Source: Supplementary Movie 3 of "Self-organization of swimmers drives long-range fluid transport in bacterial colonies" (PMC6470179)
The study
The authors grow colonies of flagellated bacteria on agar. Most cells in such colonies have become sessile, but some remain motile. They film how the motile cells behave at the colony edge, mainly in Proteus mirabilis, and ask what governs that behaviour.

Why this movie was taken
It belongs to a comparison of species, here Escherichia coli. The strain is HCB1737, with wild-type flagellar motility (its FliC S219C mutation only allows flagella to be dye-labelled; no label is used here). Colonies were grown on 0.6% LB agar for 24 h at 30 °C and about 85% humidity, conditions that do not support swarm expansion. Single panel, phase contrast, 40x objective, no fluorescent marker; grey levels are phase contrast only. The view is of the colony edge. In another figure of the paper the dark area at the top is bare agar; this is not stated for this movie. Recorded and played at 30 frames per s; printed clock 0.03 to 7.83 s. Scale bar 10 µm.

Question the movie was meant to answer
How are E. coli cells oriented, and how do they move, at the colony edge and further inside?

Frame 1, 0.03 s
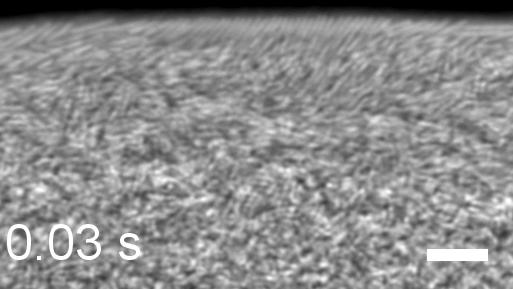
This is the edge of an E. coli colony, a dense film of rod-shaped cells in a thin layer of fluid on soft agar. Each motile cell carries several flagella along its body, driven by rotary motors that run on the proton gradient. In dilute liquid, the filaments bundle to push the cell forward, and motor reversals make it tumble. Here crowding, the agar and the fluid boundary constrain that swimming, and after 24 h without swarm expansion many cells are probably sessile. The movie asks how the rods are oriented and whether flagella still move them, at the rim and deeper in.

The rods at the rim are packed side by side in local parallel order, seen as fine stripes that meet the boundary at a slant, more steeply near the middle and at a shallower angle toward one side. The dark area beyond is probably bare agar. Several micrometres inward the order breaks into differently angled patches, some nearly parallel to the edge. Beyond roughly 25 µm, only coarse speckle remains, with no clear cell axes, probably because cells there are stacked in layers or tilted. One frame cannot show which cells are moving, or whether growth, confinement or swimming aligned the rim.

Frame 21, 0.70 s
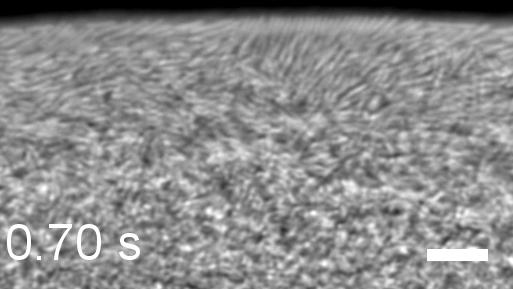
The rim cells are streaming along the colony edge. Slanted rods just inside the boundary travel clockwise around the colony, as displayed, at about 20-27 µm/s on the upstream flank and nearly 30 µm/s downstream, while the outer boundary stays put. Growth cannot do this, since E. coli takes tens of minutes to divide, and Brownian motion has no direction, so flagellar thrust is the likely source. The rods lean with their outer ends forward, as expected of cells swimming against the boundary and sliding along it, though their leading poles are not visible.

At mid-rim the stream slows to about 8-10 µm/s, and there the rods stand steepest: part of the group turns from about 40 to nearly 60 degrees by 0.70 s, forming a wedge bounded by shallower rods. Cells are probably jamming and standing up as faster ones arrive behind. The current fades within about 10 µm of the edge. Farther in, patches reorient in groups, and roughly 18-24 µm deep there is a weak average drift of 1-2 µm/s the other way. Deeper speckle changes too, but cannot be followed cell by cell.

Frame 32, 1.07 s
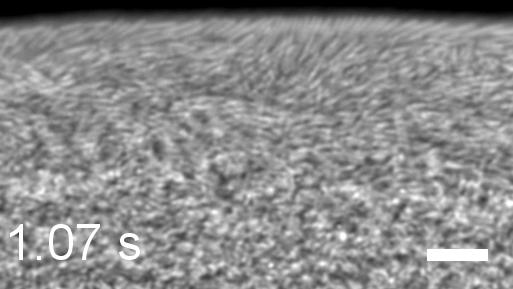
The rim current continues, at about 22-28 µm/s upstream, 9-15 µm/s through mid-rim and 34 µm/s downstream, so cells slow on entering the steep zone and speed up on leaving it. The wedge loses its sharp upright flank by 1.07 s and blends into its neighbours, but rods there still stand at about 45-50 degrees. It is therefore a standing zone that individual cells pass through, rather than a fixed set of cells. Crowding probably keeps it in place: steep rods take up less of the edge, so slow cells can pack closely.

Roughly 13-17 µm inside, a mixed region orders by about 0.90 s into a curved band lying nearly parallel to the edge. It bows into an arch by 1.00 s and is breaking up by 1.07 s. On the upstream flank, a small group now slants the opposite way. The arch lies between the rim current and the weaker reverse drift, so shear between them probably bends the cells there. Similar short-lived swirls form in other dense swimming suspensions. The deepest speckle still changes without resolvable axes.

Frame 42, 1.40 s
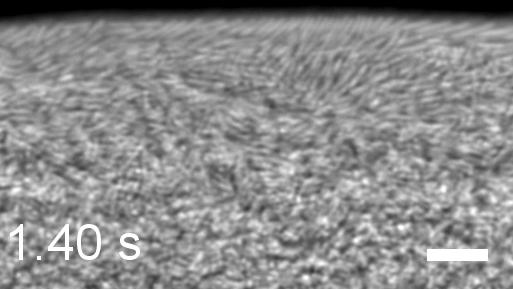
The rim cells keep the steep zone at mid-rim while streaming through it. From about 1.17 s its upstream part leans over, from 50 to about 36 degrees, while the downstream part stays near 45 degrees and stands out as a compact group 5-13 µm inside the edge at 1.40 s. Rods along its upstream and inner sides lie nearly parallel to the edge or tilt the opposite way, so orientation changes abruptly within a few cell widths. This is where cells arriving at about 22-25 µm/s meet ones moving at 15-18 µm/s, so compression probably raises the mismatch faster than contact can smooth it. Downstream the stream reaches about 40 µm/s, faster than the 20-30 µm/s typical of free-swimming E. coli, so neighbours or moving fluid may carry the cells along.

Beyond about 28 µm, the speckle keeps most of its pattern for 33 ms and more than half for 100 ms, whereas the zone 10-20 µm deep keeps only about a third for 100 ms. The deep cells are thus slower, though still moving, and their paths remain unresolved.

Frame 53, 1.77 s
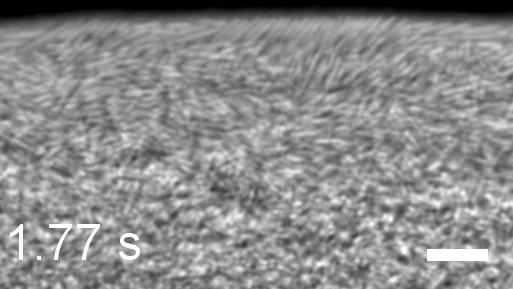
The colony edge shows order outlasting the cells that make it. The steep mid-rim group stays in place for this whole interval, narrows near 1.53 s and stands out at over 50 degrees again by 1.77 s. Meanwhile individual rods pass through it at about 11-14 µm/s, so its tilt belongs to the site. Cells approach at 23-29 µm/s and leave downstream at about 40 µm/s; crowding probably turns them as they slow and lets them lie down again as they escape. The outermost slanted rods also keep their shared tilt while streaming past.

Just inside and on the upstream side, motile cells overturn the order faster. Oppositely tilted rods meet the steep group in a V at 1.47 s, and this contact has dissolved by 1.77 s. About 17-27 µm deep, rods on the group's inner side lie mostly near-parallel to the edge. Here the average drift is again weakly against the rim current, by 1-2 µm/s, so shear between the two layers may help hold the rods parallel.

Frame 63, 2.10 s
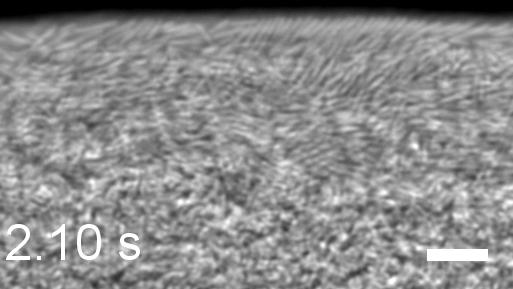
The rim cells join the steep mid-rim group to the slanted layer outside it. After a last sharp contact with oppositely tilted rods at 1.87 s, its rods lean over from about 54 to 44 degrees. By 2.10 s they form one broader slanted group reaching roughly 13 µm inward. The stream still slows from 20-30 µm/s on the upstream flank to about 11 µm/s here, so the jam persists even as its tilt relaxes. Contact with the rim layer probably drew the inner rods into line, though the fall in current from the edge to about 10 µm deep shears these rods and could do the same.

On the group's inner side, near-parallel rods become clearer from 1.93 s. By 2.10 s a small group about 20-26 µm deep shows regular, gently tilted stripes, so cells there can align too, at least briefly.

Fine speckle farther in still turns over, but a darker smudge about 27 µm deep stays in place throughout. Some deep cells may be sessile or trapped, although uneven thickness or a fixed feature out of focus would look the same.

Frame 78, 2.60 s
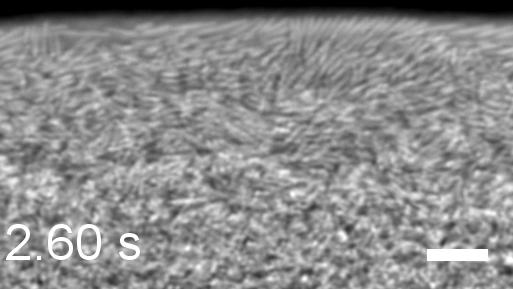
The rim cells keep streaming while the steep mid-rim group fans out. The downstream part of the group holds near 45 degrees, and from about 2.37 s rods on its upstream side steepen to match or exceed it, so by 2.60 s the group grades from nearly upright to shallow. The steep order had not left this stretch; it spread back upstream. Cells arrive at 16-25 µm/s and pass through at 9-15 µm/s, so a queue growing backward is a likely cause. On the upstream flank, rods slant the opposite way by 2.27 s, and a small group is near-upright at 2.60 s behind a thin patch of rods lying almost flat along the edge.

The interior remains less stable. A shallow bowl of rods appears about 26-29 µm deep near 2.43-2.50 s and is losing its shape by 2.60 s. Yet beneath the moving cells some rod-shaped contrast, from about 4 µm inward, has not changed position since the start. It most simply comes from sessile cells, expected at 24 h, although fixed features of the agar could contribute. The outermost 3 µm lacks these rods and is the stream's fastest lane.

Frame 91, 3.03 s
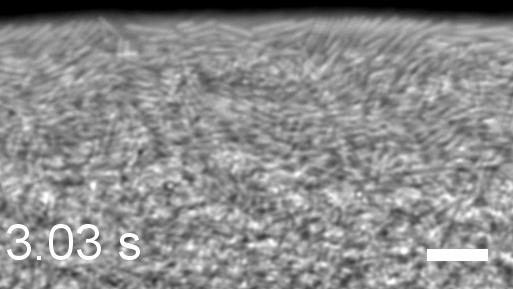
The rim current carries an ordered group toward mid-rim. The near-upright rods on the upstream flank shift about 10 µm along the edge between 2.60 and 3.03 s, or 20-25 µm/s, with the continuous stream around them. They lie across their direction of travel, so forward swimming alone cannot move them; slanted cells pressing from behind and moving fluid probably push them. The flatter rods ahead are in faster-moving flow, about 26 µm/s against 17-20 µm/s, which fits the sparse patch between them and the group. By 3.03 s the group has narrowed to a peak between opposing slants.

At mid-rim, cells creep through at 8-9 µm/s, the slowest part of the edge. Outermost rods there stand up to nearly 60 degrees around 2.87 s, then lean over after 2.90 s. Slow passage and steep tilt again occur together, as a jam would produce, although steep rods also direct less of their thrust along the edge. The interior keeps reorganising: rods curve into a swirl about 9-13 µm deep at 2.97 s that is lost by 3.03 s.

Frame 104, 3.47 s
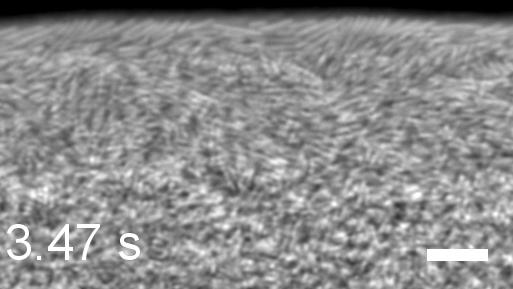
The rim current goes on after the upright group loses its form. The group's peak merges into slanted and shallow rods by about 3.17 s, but cells on this flank still stream downstream at 20-27 µm/s, so only its alignment was brief. In the thin patch ahead, single rods lying almost flat can be followed along the edge. They reach mid-rim, where the stream drops to 8-10 µm/s among rods standing at 40-48 degrees, then leave at about 32 µm/s.

The upstream side of the steep zone changes more. Its rods now lie nearly parallel to the edge, and at 3.47 s some 5-12 µm deep tilt the opposite way, making a V-shaped contact that recalls the one at 1.47 s. Fast cells arriving almost flat against slow, steep ones would produce such a sharp boundary. Farther in, rods about 15 µm deep arch at 3.23 s, then the arch is lost.

Two compact spots about 28 µm deep hold position until roughly 3.17-3.23 s while surrounding speckle changes. They could be trapped or sessile cells seen end-on, but small inclusions are equally possible.

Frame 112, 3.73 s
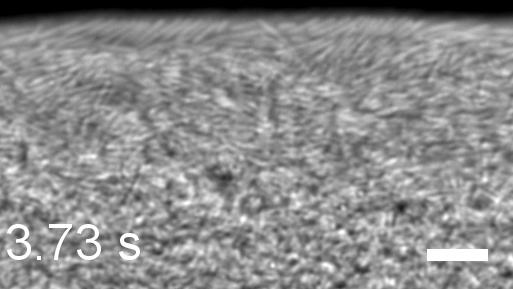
The rim cells stream faster on the upstream flank, at about 30-36 µm/s, and still slow to 10-12 µm/s in the slanted mid-rim zone, whose rods stay near 37-40 degrees. The sharp line of opposing rods in the V relaxes by about 3.60 s, but cells on that side remain nearly parallel to the edge or tilted slightly the other way, so the two sides keep different alignments. One side holds fast cells in line with the current and the other slow, crowded ones, which fits the boundary persisting after its sharpest rods have gone. On the upstream flank, outer rods that lay shallow steepen into a more uniform slanted band by 3.73 s.

About 12-25 µm deep, rods that sloped inward toward one another flatten into a near-parallel band by 3.60-3.70 s. The drift there again runs weakly against the rim current, so shear between the two could align them.

Deeper in, a few spots about 26-31 µm from the edge keep their positions for roughly 0.26 s while neighbouring speckle turns over. Trapped or sessile cells among moving ones would explain this, though thicker patches or inclusions would also fit.

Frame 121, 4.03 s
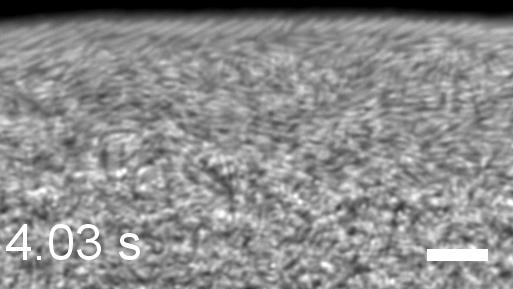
One rim cell now shows how the current meets the slow mid-rim zone. A thin, straight streak about 6 µm long, probably an elongated cell or two end to end, lies against the prevailing slant and is carried downstream at about 20 µm/s. It stops advancing as it reaches the steeper rods, turns nearly upright by 3.90 s, moves slightly inward and is lost by 4.03 s. Slower neighbours ahead and moving ones behind probably levered it round, and a cell displaced inward this way would leave the stream.

The rim cells also even out their alignment. At mid-rim, rods 4-9 µm deep drop from about 35 to 20 degrees at the end of the interval, leaving a continuous slanted layer about 4-5 µm deep. The current through that stretch is somewhat quicker, 14-18 µm/s, and reaches 25-40 µm/s on the flanks, so the jam may be easing.

About 20-25 µm deep on one flank, rods curl into a small arch by 4.03 s. A dark patch about 26 µm deep persists but stretches obliquely, which fits deformable material among moving cells better than a rigid inclusion.

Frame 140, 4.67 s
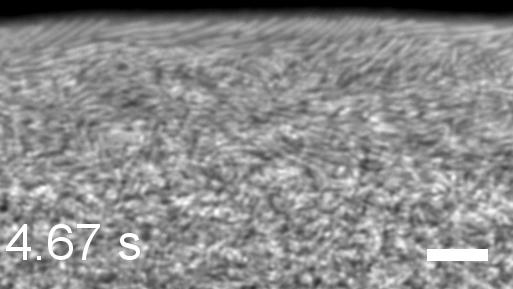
The rim cells ease and then rebuild the mid-rim jam. While the rods 4-9 µm deep at its centre lie shallow, at 13-20 degrees around 4.17-4.27 s, the average flow over this interval is among the quickest there so far, 16-19 µm/s. From about 4.37 s they stand up again, reaching about 28 degrees by 4.67 s. Just downstream the rods stayed at 30-40 degrees throughout, so the order regrows from a surviving part of the zone. Steric contact with those steep rods and with the rim layer probably turns newly arriving cells. On the upstream flank cells stream at 30-39 µm/s, lying shallow along the edge.

Behind this fast flank, about 5-14 µm deep, rods tilt against the rim's slant, most strongly near 4.27 s. They sit where the current gives way to the slower interior, so shear there may turn them. About 17-25 µm deep, rods stay mostly near-parallel to the edge from 4.13 s, though individual stripes change. The stretching deep patch is no longer recognisable by 4.23 s, consistent with moving cells having dispersed it.

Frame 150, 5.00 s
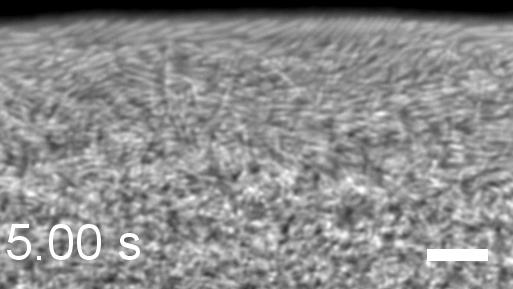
The rim cells hold the slanted domain at mid-rim and just downstream, at about 30-36 degrees, through the whole interval. They pass through it at 11-17 µm/s, while the upstream flank streams at 30-41 µm/s and the downstream rim at 28 µm/s. Its inner rods grade into near-parallel neighbours where the current fades, about 10-14 µm deep. At the domain's downstream flank, a thin streak tilts the opposite way around 4.83-4.93 s, marking an abrupt mismatch with its neighbours.

Behind the fast upstream flank, cells lose their parallel order from about 4.90 s. By 5.00 s several thin streaks, some near-upright, cut across their neighbours about 5-15 µm deep. One keeps almost the same position for several frames, so it is not drifting with the rim stream; it may be a cell pointing into or out of the packed layer where the current gives way to the interior. Swimmers crossing between layers or cells in an overlapping plane would both look like this.

The near-parallel band 13-17 µm deep beneath the slanted domain persists, while deeper speckle keeps turning over.

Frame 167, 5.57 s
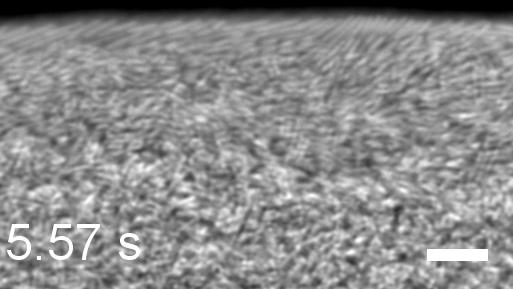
The rim cells deepen the mid-rim jam. Rods 4-9 µm deep steepen to about 40 degrees by 5.17-5.27 s, and by 5.47 s a continuous slanted band reaches roughly 15-17 µm inward, fanning by 5.57 s and grading into near-parallel rods below. The stream falls to 10-11 µm/s here although cells arrive at 33-43 µm/s, the largest drop along the edge so far, and it stays slow downstream too, about 17 µm/s instead of the usual 30 or so. Cells arriving faster than they leave would crowd together and stand up, which probably rebuilds the band; they may also be pushed inward or into another layer.

Upstream, the crossing streaks are no longer recognisable by 5.10 s, and shallow, gently slanted rods cover this part of the rim by 5.57 s. The streaks were lost too soon to show a path, so evidence that they were individual swimmers remains weak.

About 34 µm deep, a dark oblique spot holds position until about 5.20 s among changing speckle, then is lost by 5.30 s. This fits a briefly trapped cell or clump, though an inclusion drifting out of focus would look similar.

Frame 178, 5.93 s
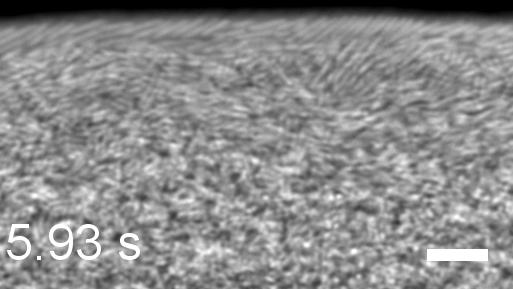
The rim current stalls most strongly at mid-rim. Cells arrive from upstream at 32-41 µm/s but creep through the steep domain at only 6-11 µm/s, and its rods 9-14 µm deep rise from about 30 to 45 degrees by 5.87 s. The order has thus grown steeper and deeper as the flow slowed, as a tighter jam would do. By 5.77-5.80 s the steep rods end abruptly on the upstream side against near-parallel ones. By 5.93 s that side carries oppositely tilted rods, and cells beneath curve into a shallow bowl about 16-20 µm deep, making the whole group roughly U-shaped. Fast cells pressing on the stalled group, with slower interior cells below, probably bend the alignment this way. The outermost cells again keep their shallower slant.

Upstream, rods about 14-20 µm deep curl into an arch by 5.77-5.80 s and lose it by 5.93 s, so interior order remains brief.

At about 30-33 µm, one dark spot stays put until at least 5.80 s, at a site that was also dark around 3.7-4.4 s. Its return to one place favours something fixed, such as a sessile cell or inclusion.

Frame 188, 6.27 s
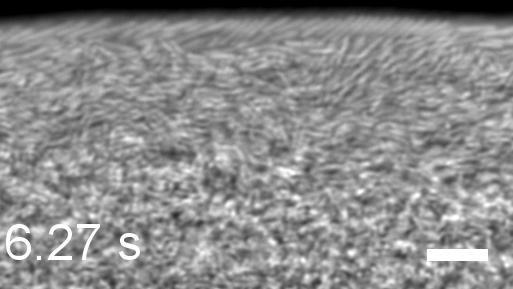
The rim cells keep the steep mid-rim domain, at 33-47 degrees, while its U-shaped bend comes apart. The stall eases slightly: cells now pass through at 12-14 µm/s, and the downstream rim recovers to about 29 µm/s. The opposing rods on the domain's upstream side lose their tilt by about 6.10 s, and the bowl beneath flattens into near-parallel rods by 6.27 s. The bend may have relaxed because the jam pushed less strongly on its neighbours. On the upstream flank, where the outermost cells stream at 34-39 µm/s, thin streaks slant the other way about 5 µm inside the edge by 6.27 s, near the inner border of the fastest lane.

About 21-26 µm deep, cells curve round a spot some 6-7 µm across from about 6.10 s, with a dark patch inside by 6.17 s, and the arc is still traceable at 6.27 s. It may be a small vortex driven by swimmers, but rotation is not resolved, and cells bending round a clump would look similar.

Farther in, a dark spot near 32 µm and a bright patch near 39 µm hold position for the full 0.33 s, in keeping with slow, sessile or trapped material among moving cells.

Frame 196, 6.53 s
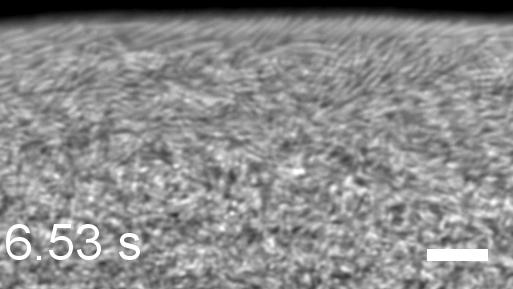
The rim cells keep streaming, at 28-34 µm/s upstream, but cells creep through mid-rim and just downstream of it at only 9-11 µm/s. The mid-rim domain gives up much of its steepness at its centre: rods 4-9 µm deep lean from about 35 to 20 degrees from about 6.37 s. Just downstream they stay near 40 degrees, so the steepest part of the zone now lies farther along the current. The thin outer layer keeps its slant throughout. On the domain's upstream flank, near-parallel rods appear just beneath that layer from about 6.37 s and bow into a low arch by 6.53 s. Cells carried along the edge and pressed against slower ones ahead would probably buckle this way.

Farther upstream, cells about 18 µm deep curl near 6.37 s, slant together by 6.40-6.43 s, then lose that order. The arc round the possible vortex is no longer traceable by 6.53 s, so it too was brief, and its rotation remains unproven.

The dark spot near 32 µm stays in place again, now for about 0.6 s. A dark streak near 22 µm also lasts, shifting only slightly. Slow, sessile or trapped cells remain plausible, as do inclusions.

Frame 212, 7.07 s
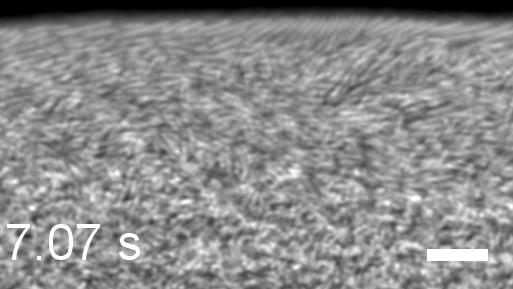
The rim current continues at 31-39 µm/s upstream and slows to 14-15 µm/s through mid-rim. The domain there is weak at first, its centre lying at 16-25 degrees, and sharpens by 6.97-7.07 s into an oblique group that ends abruptly about 13 µm deep against near-parallel rods. Just downstream, rods stay at 33-42 degrees throughout. The surviving steep rods, together with the outermost cells' common slant, may again have provided the template for this recovery.

The motile cells also briefly bend part of the interior into a closed loop. About 21 µm deep, toward the flank beyond the steep domain, near-upright rods border an oval some 6-7 µm across at 6.63 s. Only a few upright ones remain at 6.70 s, and near-parallel rods cover the site by 6.80 s. Cells at this depth drift on average at 1-2 µm/s against the rim current, too slowly to explain the loop, so local thrust probably curled them; it is lost too soon to show rotation.

Deeper, a dark patch near 26 µm can be found close to one place from 6.80 to 7.07 s, but trapped cells and inclusions remain indistinguishable.

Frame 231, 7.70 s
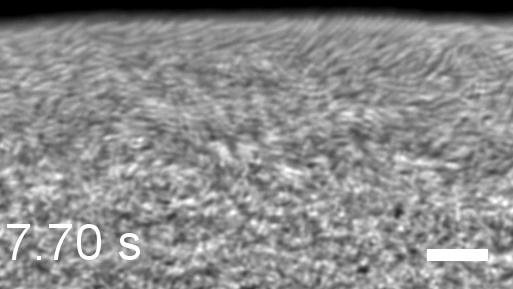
The rim cells keep the same pattern of flow: 33-37 µm/s upstream, 12-16 µm/s through mid-rim and about 37 µm/s downstream. The mid-rim cells keep their slant, at 30-40 degrees, but the oblique group's abrupt inner end softens by 7.17-7.27 s. By 7.70 s slanted rods still reach roughly 8-10 µm inward and bend beneath into a shallow bowl. On the downstream flank, rods about 5-12 µm deep curl into a tight swirl, where the fast rim lane gives way to slower cells; shear could roll them up, but rotation is not resolved. The outermost cells above it stay slanted.

Deeper, moving cells surround material that is not replaced. A bright patch about 25 µm from the edge holds position for the full 0.63 s, and a dark spot near 32 µm is distinct in one place from 7.27 to 7.70 s, while nearby speckle keeps changing. The dark site was also dark around 3.7-4.4 and 5.6-5.9 s, so it is probably fixed, with contrast that varies as cells pass over it. Sessile cells, inclusions or uneven thickness would all do this.

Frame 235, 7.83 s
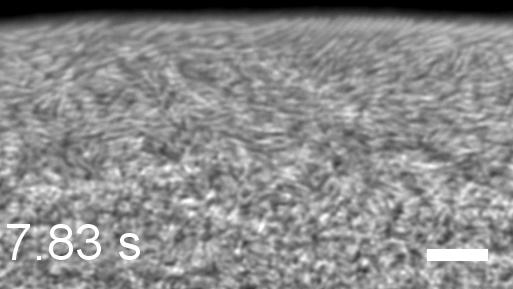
The motile cells break up order behind the upstream rim while the rim stream and the mid-rim slant go on. About 8-15 µm deep, thin streaks tilted against the rim's slant appear from about 7.77 s, and by 7.83 s they cross rods at several angles. Swimmers probably mix these groups, though overlapping cells could look similar. Beneath them, about 18-21 µm deep, rods line up near-parallel to the edge by 7.83 s. The downstream swirl is already losing its shape. Bright patches near 22 and 25 µm fade or weaken, and the dark spot near 32 µm stays in place.

Overall, E. coli's outermost rods lean forward along a clockwise edge current, as displayed, of about 20-40 µm/s that lasts the whole movie and fades within 10 µm. At mid-rim it slows to about 10-15 µm/s where rods stand steepest, so steep order marks a lasting jam through which cells pass. About 13-25 µm deep, motile cells drift weakly the other way, while fixed rod shapes beneath show that some cells are probably sessile. Swimming best explains the flow.

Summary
This 24 h *E. coli* colony edge carries a persistent current. For all 7.8 s the outermost 3-4 µm of rods stream clockwise around the colony, as displayed, at about 20-40 µm/s on the flanks, while the boundary stays put. The current fades within about 10 µm. Growth cannot do this; flagellar thrust can, with neighbours probably pushed and carried.

At mid-rim cells slow to about 6-19 µm/s and stand steeper, then accelerate away. The steep order therefore marks a lasting slow zone, not one group of cells: mostly 40-55 degrees until 3 s, flattest near 4.2 s as flow there quickened, steep and U-shaped at 5.93 s after it stalled. One rod was carried in at about 20 µm/s and turned upright there (3.73-3.90 s).

Farther in, bands, arches, V-shaped contacts and curls usually last tenths of a second. About 13-25 µm deep there is a weak opposite drift. Rod-shaped contrast fixed throughout suggests sessile cells beneath the swimmers.

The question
Orientation: outermost rods meet the boundary at roughly 10-25 degrees, outer ends forward along the current, and rods just inside at mid-rim mostly at 30-50 degrees. Roughly 10-25 µm inside, order is patchy and often near-parallel to the edge. Deeper axes are rarely resolved.

Movement: the rim moves one way. About 18-24 µm deep the mean drift is 1-2 µm/s the opposite way in every third of a second; moving cells reach about 5-10 µm/s in places, diluted by cells going both ways and by fixed ones. This fits two adjacent counter-moving layers, but the inner one is weak here. The study's *P. mirabilis* and wild-type *B. subtilis* colonies show a rim current in the same displayed direction near 30 µm/s, while smooth-swimming *B. subtilis* shows almost none. Individual rods can be followed at the rim, not deeper. With no non-motile *E. coli* control here, swimming remains an inference.

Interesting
1. The current and slant share one handedness. In other work *E. coli* circles clockwise near solid surfaces and counterclockwise at air-liquid interfaces (PMC5822344), and keeps to one side of channels (PMC13078776). Flagellar chirality could therefore set the direction, but one edge segment cannot show it. Image other edges from a known viewing side, and compare non-motile *motA* and smooth-swimming *cheY* mutants.

2. The slow, steep zone stays near one site. Thinner fluid, edge shape or sessile cells beneath might snag the stream; steep rods also direct less thrust along the edge. Film for minutes, and map speed, tilt and film thickness together.

3. Fixed rods underlie the moving cells from about 4 µm inward, but not in the fastest lane. They are probably sessile, though agar features could contribute. Label a few cell bodies, dye their flagella (FliC S219C allows this), and track both layers confocally.

